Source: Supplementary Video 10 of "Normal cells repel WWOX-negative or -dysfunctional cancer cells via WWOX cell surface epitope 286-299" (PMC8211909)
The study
The authors bring together cells with functional WWOX and cells with absent or dysfunctional WWOX, and use time-lapse microscopy to test how each type responds to the other.

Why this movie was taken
It is one of a set of sudden-encounter experiments. Wild-type mouse embryonic fibroblasts (MEFs) were transiently transfected with ECFP-IκBα, EGFP-ERK and DsRed-WWOX, cultured as a monolayer for 24-48 h, then Wwox knockout MEFs were added from suspension. The signal is FRETc, corrected energy transfer from ECFP to EGFP to DsRed, used as a readout of binding among the three proteins; it is not a stain for cell outlines. The colour bar is labelled DeltaF/F, from black (low) to yellow-white (high). Coloured ovals, ROI 1-6, are measurement regions; what each encloses is not stated. Single panel. The printed clock, read as minutes:seconds, runs to about 1470 min, about 15 min per frame. Scale bar 50 µm. Some figure legends number the videos differently; the identification follows the file order and video list.

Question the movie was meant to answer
What happens to the three-protein FRET signal in wild-type cells over time after knockout cells are added?

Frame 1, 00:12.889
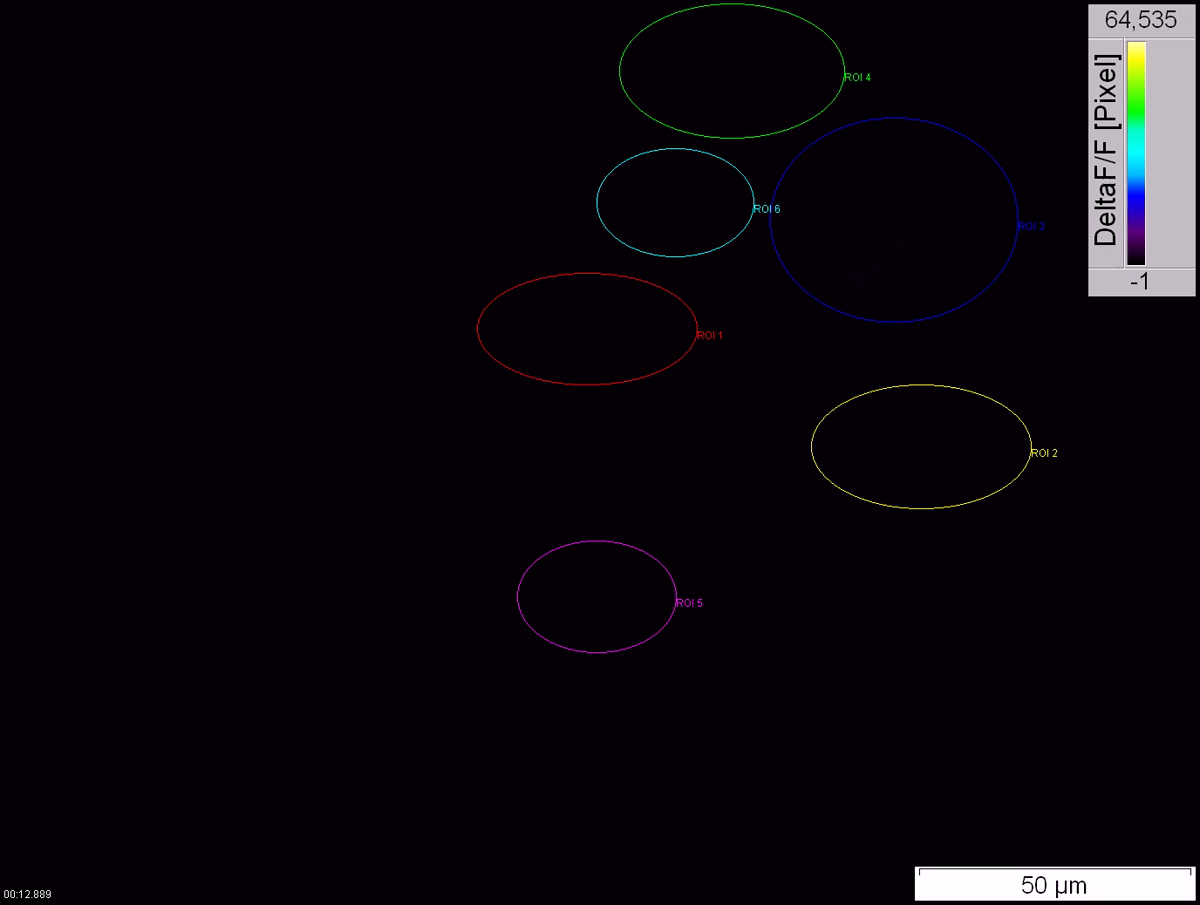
The system is a monolayer of wild-type mouse fibroblasts, some of which carry three tagged proteins: IκBα, which restrains NF-κB in the cytoplasm; ERK, the kinase that relays growth-factor and stress signals; and WWOX, an adaptor whose WW domains dock partner proteins. In T-leukaemia cells, WWOX binds both IκBα and ERK, and a differentiation stimulus changes that complex over hours (PMC5864757). Energy passes from ECFP-IκBα through EGFP-ERK to DsRed-WWOX only when the tags lie within roughly 10 nm, so the signal is a readout of docking. It also grows with the amount of reporter and the thickness of the cell, so brightness alone is not affinity. The added Wwox knockout fibroblasts carry no reporters and should be dark.

At about 13 seconds the wild-type cells show almost no FRET on this scale, only a barely detectable trace in ROI 3 and ROI 2. Because the scale is DeltaF/F, the first frames may be low simply because they serve as the baseline, so binding is not shown to be absent. Neither outlines nor contacts are visible here; the companion transmitted-light movie of the same field (Supplementary Video 11) shows spread fibroblasts with rounded cells already lying on and between them.

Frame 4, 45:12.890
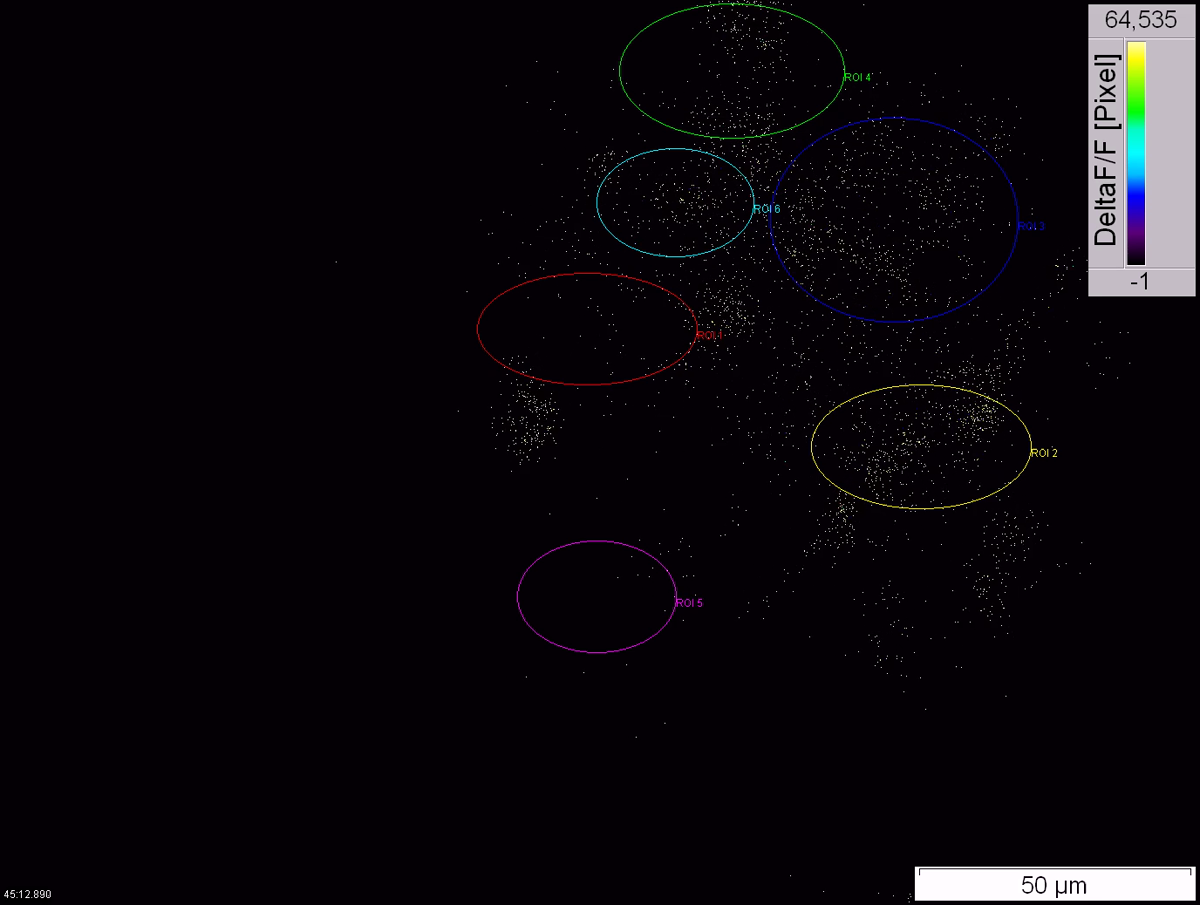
The wild-type fibroblasts appear to switch on three-protein FRET between 30 and 45 min, but the step is more likely made by the baseline than by the cells. The faint trace at 0-30 min already has nearly the same cell-by-cell pattern as the 45 min signal, and spots that carry the trace light up less often afterwards than their surroundings. That is expected if the first three time points were averaged as F0: they are held near zero, and signal shows fully only from the fourth. The reverse experiment (Supplementary Video 8, knockout cells carrying the reporters) also jumps at exactly 45 min, although its cells meet independently. IκBα/ERK/WWOX docking may therefore have been present from the start, and neither a rapid assembly step nor a shared soluble cue is needed.

What the 45 min frame does show is which cells carry signal: cell-sized patches in ROI 2, 3, 4 and 6, between them and below ROI 1 and ROI 2, with ROI 1 sparse and ROI 5 nearly empty. These cells probably differ in how much of the three reporters they express. Contact with knockout cells is not visible in this signal.

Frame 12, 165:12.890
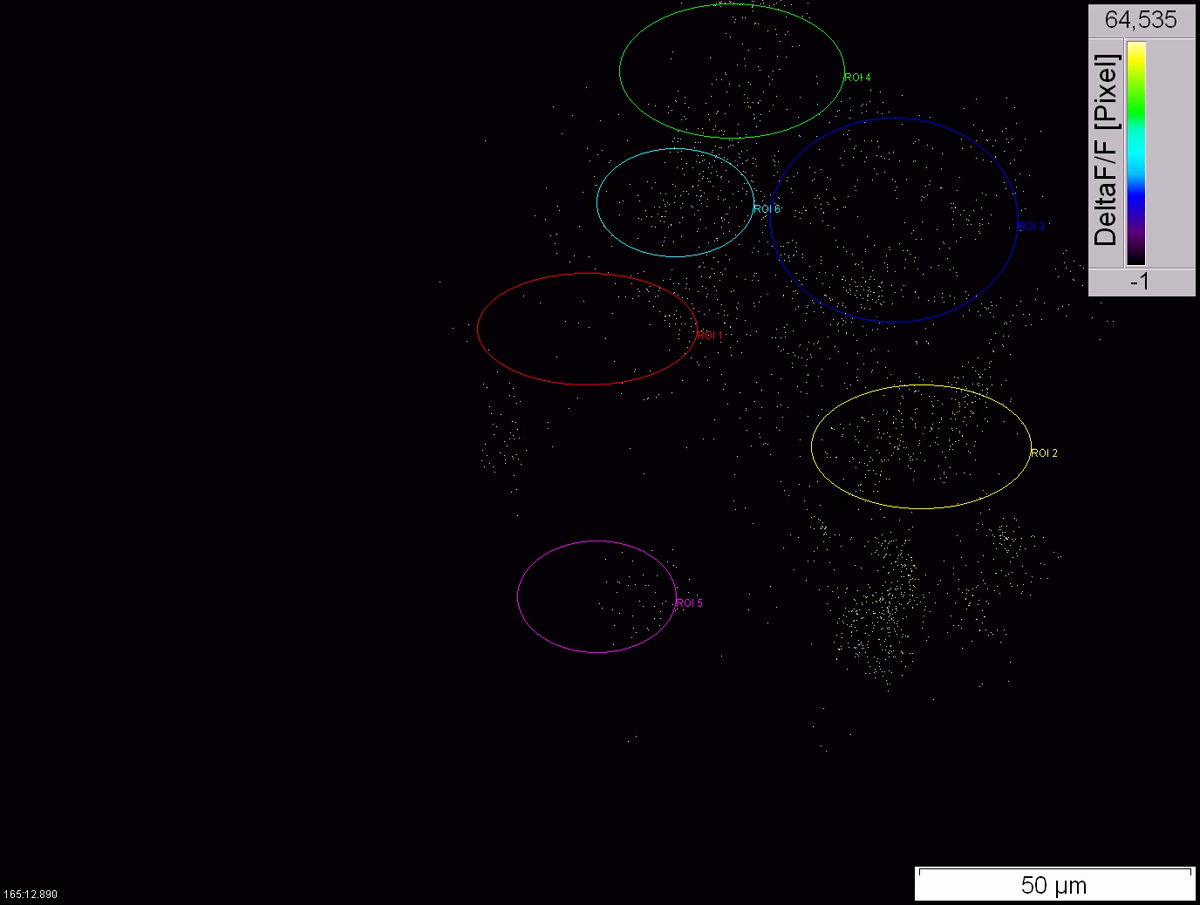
The wild-type fibroblasts carry the three-protein signal for about two hours and then lose much of it together: it rises slightly to 105 min and falls to about half by 135-165 min in ROI 2, 3, 4 and 6. The IκBα/ERK/WWOX complex may be partly separating, or IκBα may be degraded, but a shared fall can also come from detection.

One cell below ROI 2 runs the other way and strengthens several-fold by 165 min. Transmitted light of the same field shows why: it begins as a rounded, bleb-studded cell beside a second rounded cell, then settles and spreads, and the signal lies over its body. Its gain can therefore come from coming down into the focal plane, without new binding. It looks like a cell newly arrived from suspension; if it is one of the added knockout cells, which should carry no reporters, some of the signal must be background or spectral leakage. Its identity is not marked.

In ROI 5, nearly empty at 45 min, a spread cell gains weak signal by about 90 min.

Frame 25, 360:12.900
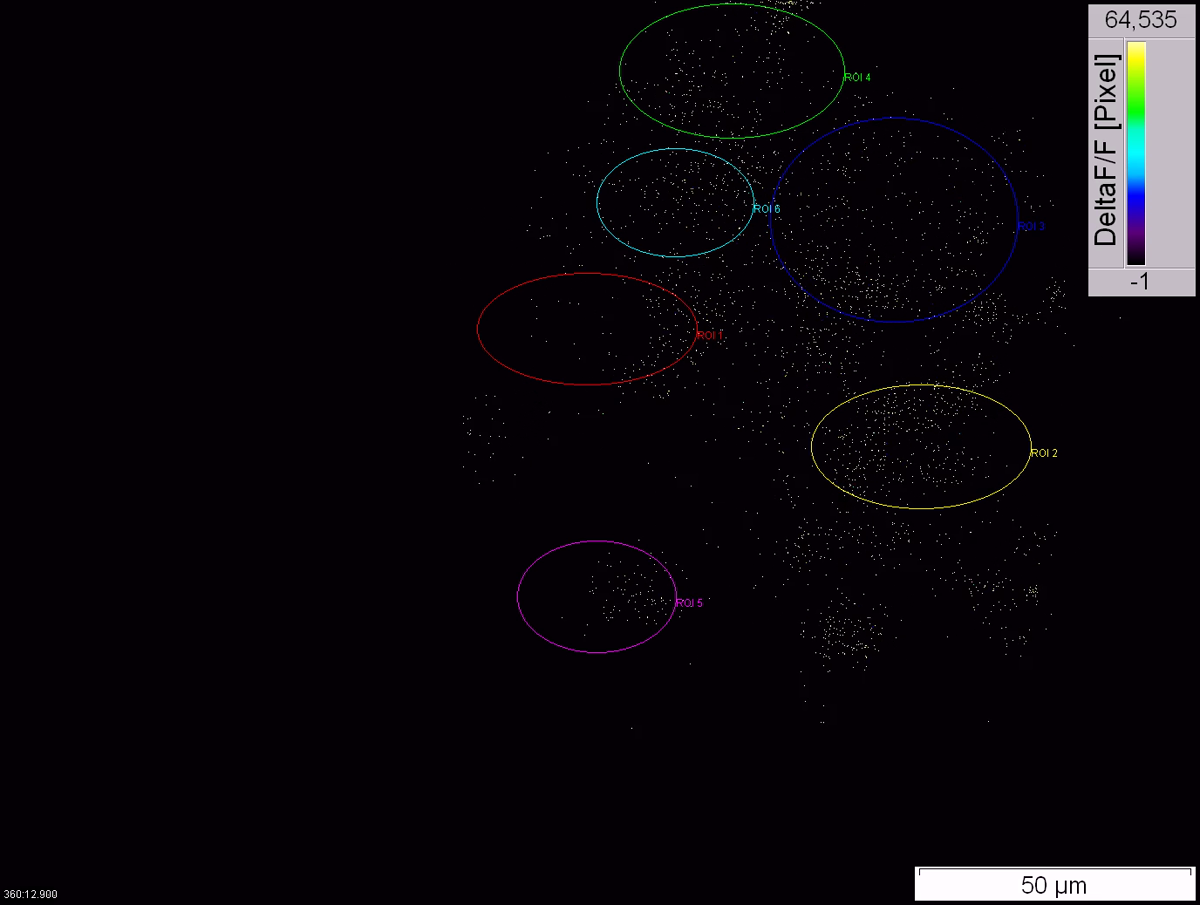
The wild-type fibroblasts lose most of their three-protein FRET together and then regain it, so the IκBα/ERK/WWOX complex, if the signal is taken at face value, comes apart and re-forms within about two hours. Signal falls in every responding patch by 180-195 min, rebounds briefly at 210, is low again at 225, recovers by 255-270 min and is well spread in ROI 2, 3, 4 and 6 at 315-360 min, with gains at the edge of ROI 1 facing ROI 6 and in ROI 5.

Recovery argues against bleaching or permanent reporter loss. In other fibroblasts, NF-κB signalling cycles with a period of roughly 1.5-2 h (PMC13325521), but plasmid-driven ECFP-IκBα may lack that feedback. A shared dip could also be detection or focus of the fluorescence; transmitted light shows no loss of sharpness here, and the reverse experiment has no such dip, so neither explanation is settled.

The recently spread cell below ROI 2 joins the fall and only partly recovers. In transmitted light it rounds up again with its companion by 360 min, so its signal follows changes in shape as well as any docking.

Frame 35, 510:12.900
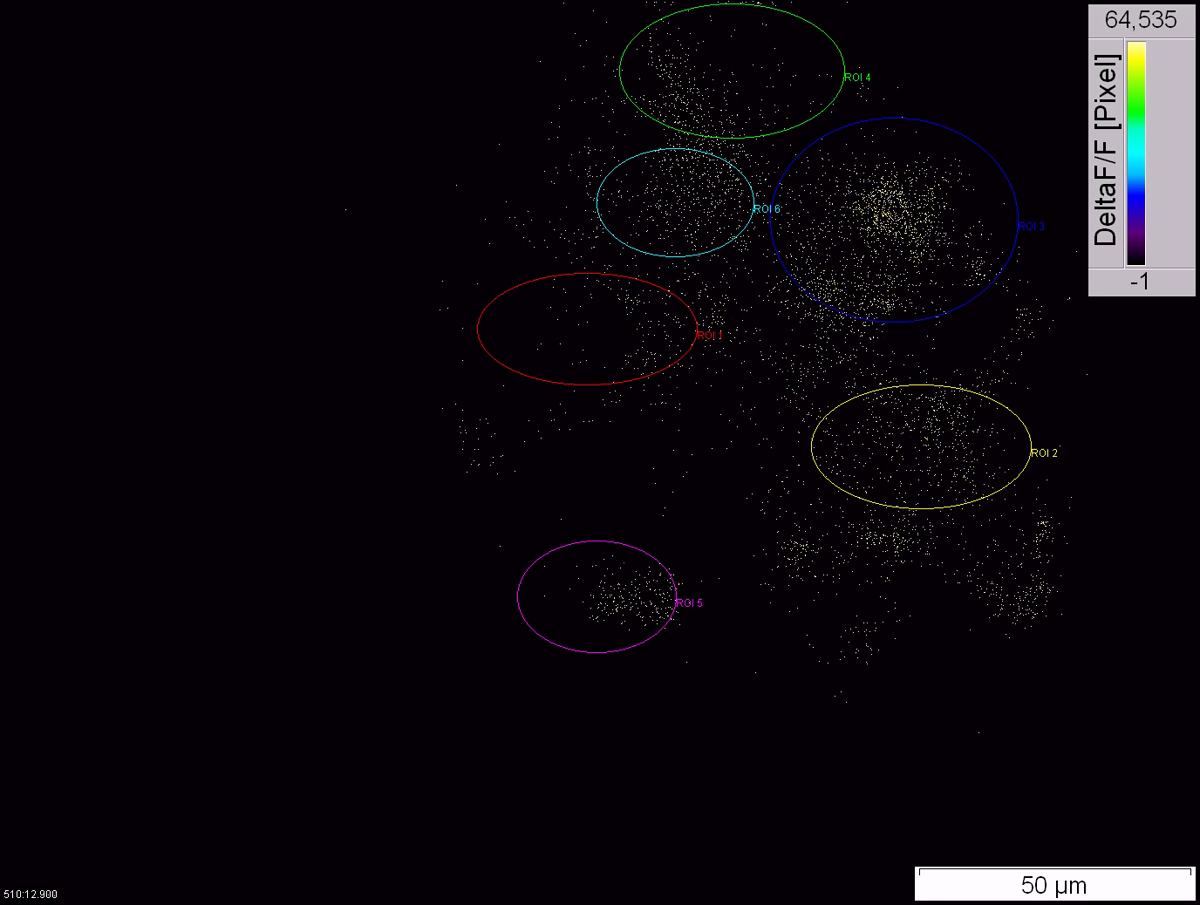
A wild-type fibroblast in ROI 3 abruptly draws in, and its three-protein FRET concentrates with it between 495 and 510 min. A broad focus fills what had been a sparse centre, with denser signal below, and the regional signal more than doubles in one interval. Transmitted light of the same field shows a large, flat fibroblast pulling in its margins at this moment, so the reporters are being stacked into a shorter, thicker cell. That explains the gain without extra IκBα/ERK/WWOX docking, though added docking cannot be excluded. Such retraction suits a cell rounding for division, or one partly losing adhesion; small round cells lie against its border, but they had been there beforehand, so contact with them is not shown to be the trigger.

The cell in ROI 5 also strengthens and ROI 2 and 6 recover, while the patch of the cell below ROI 2 stays weak. A short fall at 465 min spares ROI 6 and reverses by 480 min, too brief to read as the complex coming apart.

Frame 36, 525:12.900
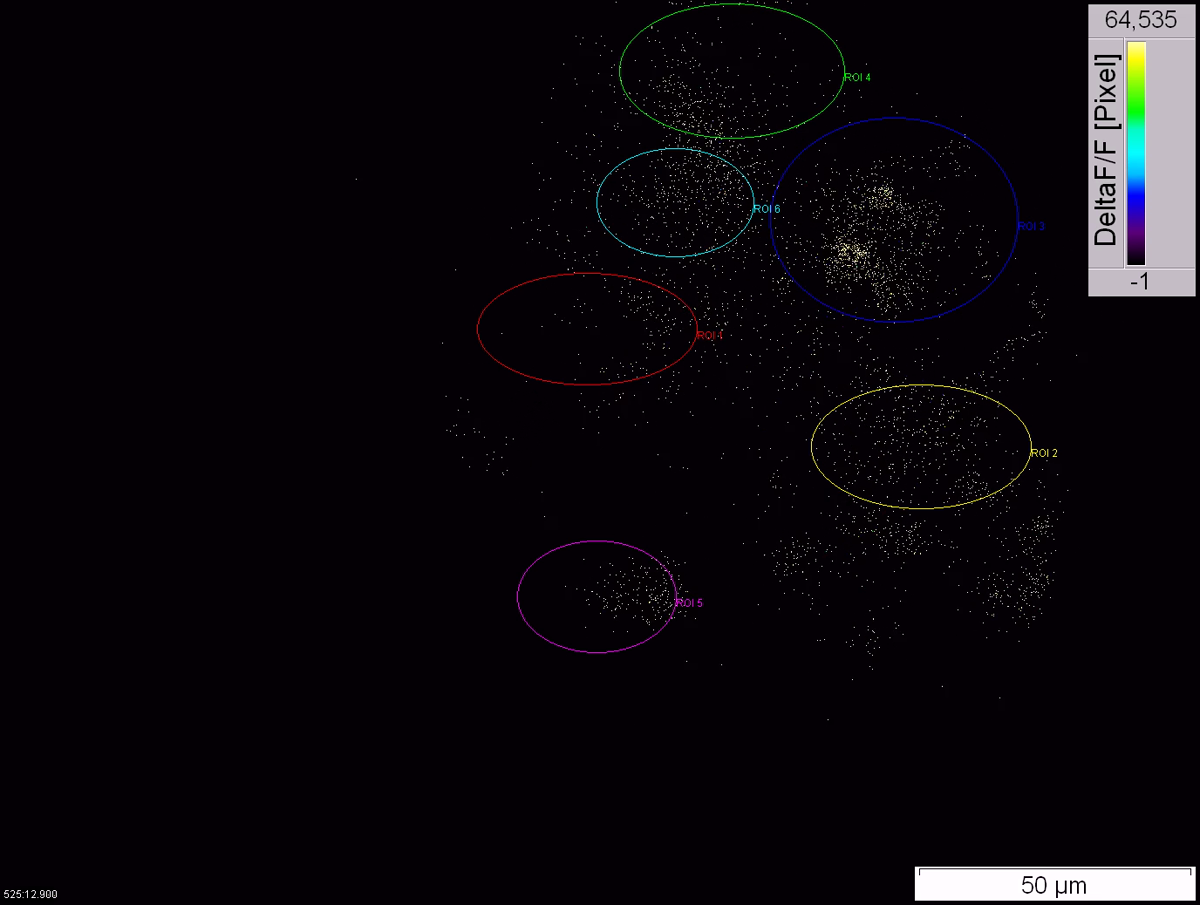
The ROI 3 fibroblast has rounded up: in transmitted light of the same field its margins are drawn in by 525 min to one compact body about 22 µm across, ringed by material left where it had been spread. Within that single cell the three-protein FRET shows two foci about 12 µm apart, a small one near the old centre and a denser one toward ROI 1. ROI 2, 4 and 6 change little, so the change belongs to this cell.

The two foci are not two daughters, because no division plane is visible between them yet. They more likely mark where reporters crowd into thick cytoplasm, or where the complex or overexpressed protein is clumped. Rounding within 15-30 min, leaving attached remnants behind, fits a cell entering mitosis; in adherent cells this follows the dismantling of focal adhesions (PMC9106588). Rounding by simple loss of adhesion can look similar (PMC10165398), so division has still to be shown. Local brightness here probably reports crowding in a rounded cell as much as IκBα/ERK/WWOX docking.

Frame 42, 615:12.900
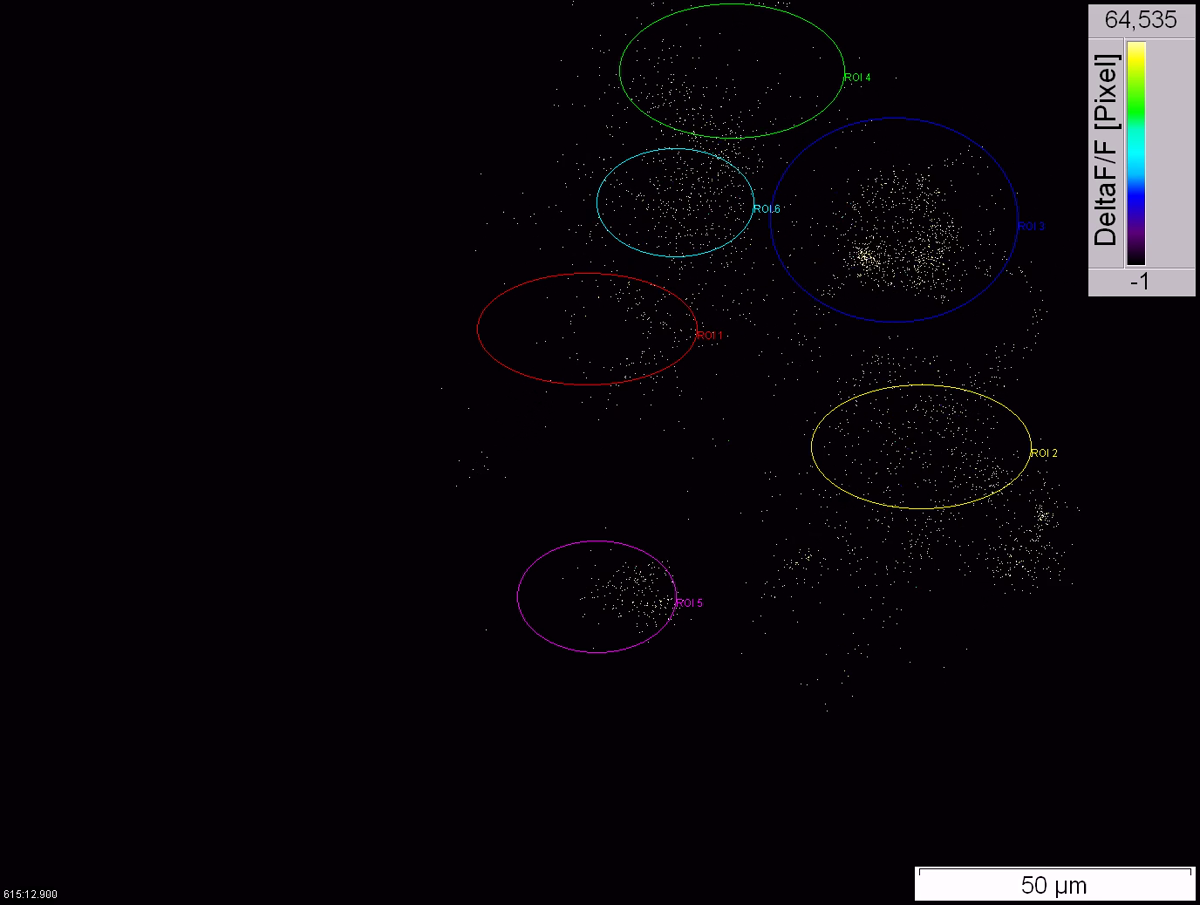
The ROI 3 fibroblast stays rounded for about an hour and a half, and its three-protein FRET stays packed inside it. The signal forms one patch about 23 µm across that matches the round cell seen in transmitted light; the upper focus fades, and the tight lower focus, about 5 µm wide, persists near the edge facing ROI 1. The sparse signal around the patch is gone because the cell has drawn in its margins.

A cell held round this long, in place and with an intact outline, is consistent with mitosis before cleavage and does not resemble one breaking up. The absence of two separated bodies therefore does not argue against division yet. The dense spot could be concentrated IκBα/ERK/WWOX complex or clumped overexpressed reporters.

Elsewhere the ROI 5 cell holds its signal and the freshly spread cell below ROI 2 stays weak, while signal builds in a neighbouring fibroblast just outside ROI 2, with a small focus by 600-615 min. Cells therefore differ, rather than sharing one response.

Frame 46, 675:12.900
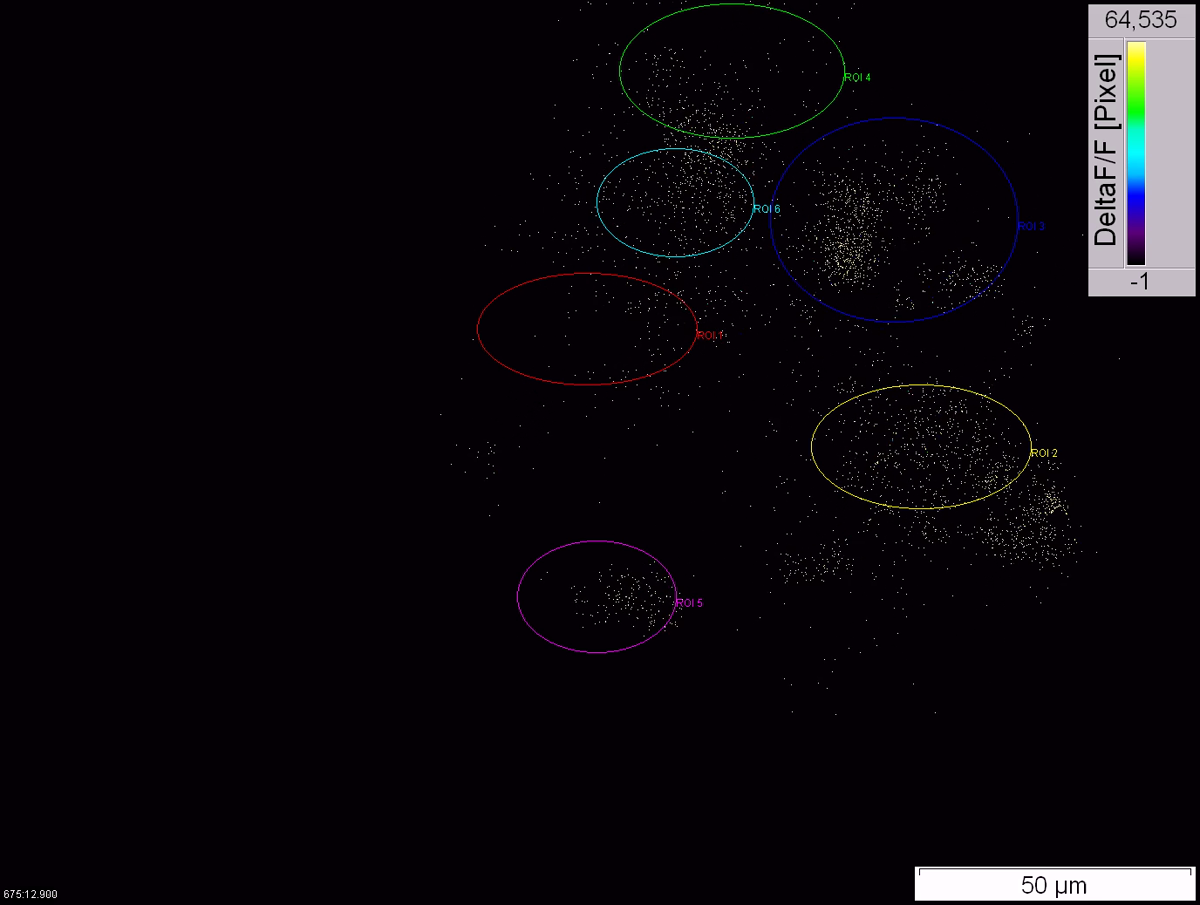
The rounded ROI 3 fibroblast comes apart into two adjoining bodies, most likely dividing. In transmitted light its surface becomes irregular and blebbed at 630 min, and by 645 min there are two: a smooth round body nearer ROI 6 and a granular, flatter one on the far side, with a smaller lobe below. The three-protein FRET follows this shape. The tight focus is gone by 630 min, replaced by an irregular band, and by 675 min a dense patch lies in the round body while fainter patches lie over the flatter one and its lower edge, across a nearly empty gap.

Both bodies carry signal, as expected if daughters inherit the reporters. Their unequal brightness need not mean unequal docking, because the round one is thicker. Without a DNA marker, division is still an inference, but an unlabelled cell wedging between them is not needed.

ROI 2 strengthens modestly and the neighbouring fibroblast outside it keeps gaining, while ROI 5 ends slightly lower. No trend in the IκBα/ERK/WWOX signal is common to all cells.

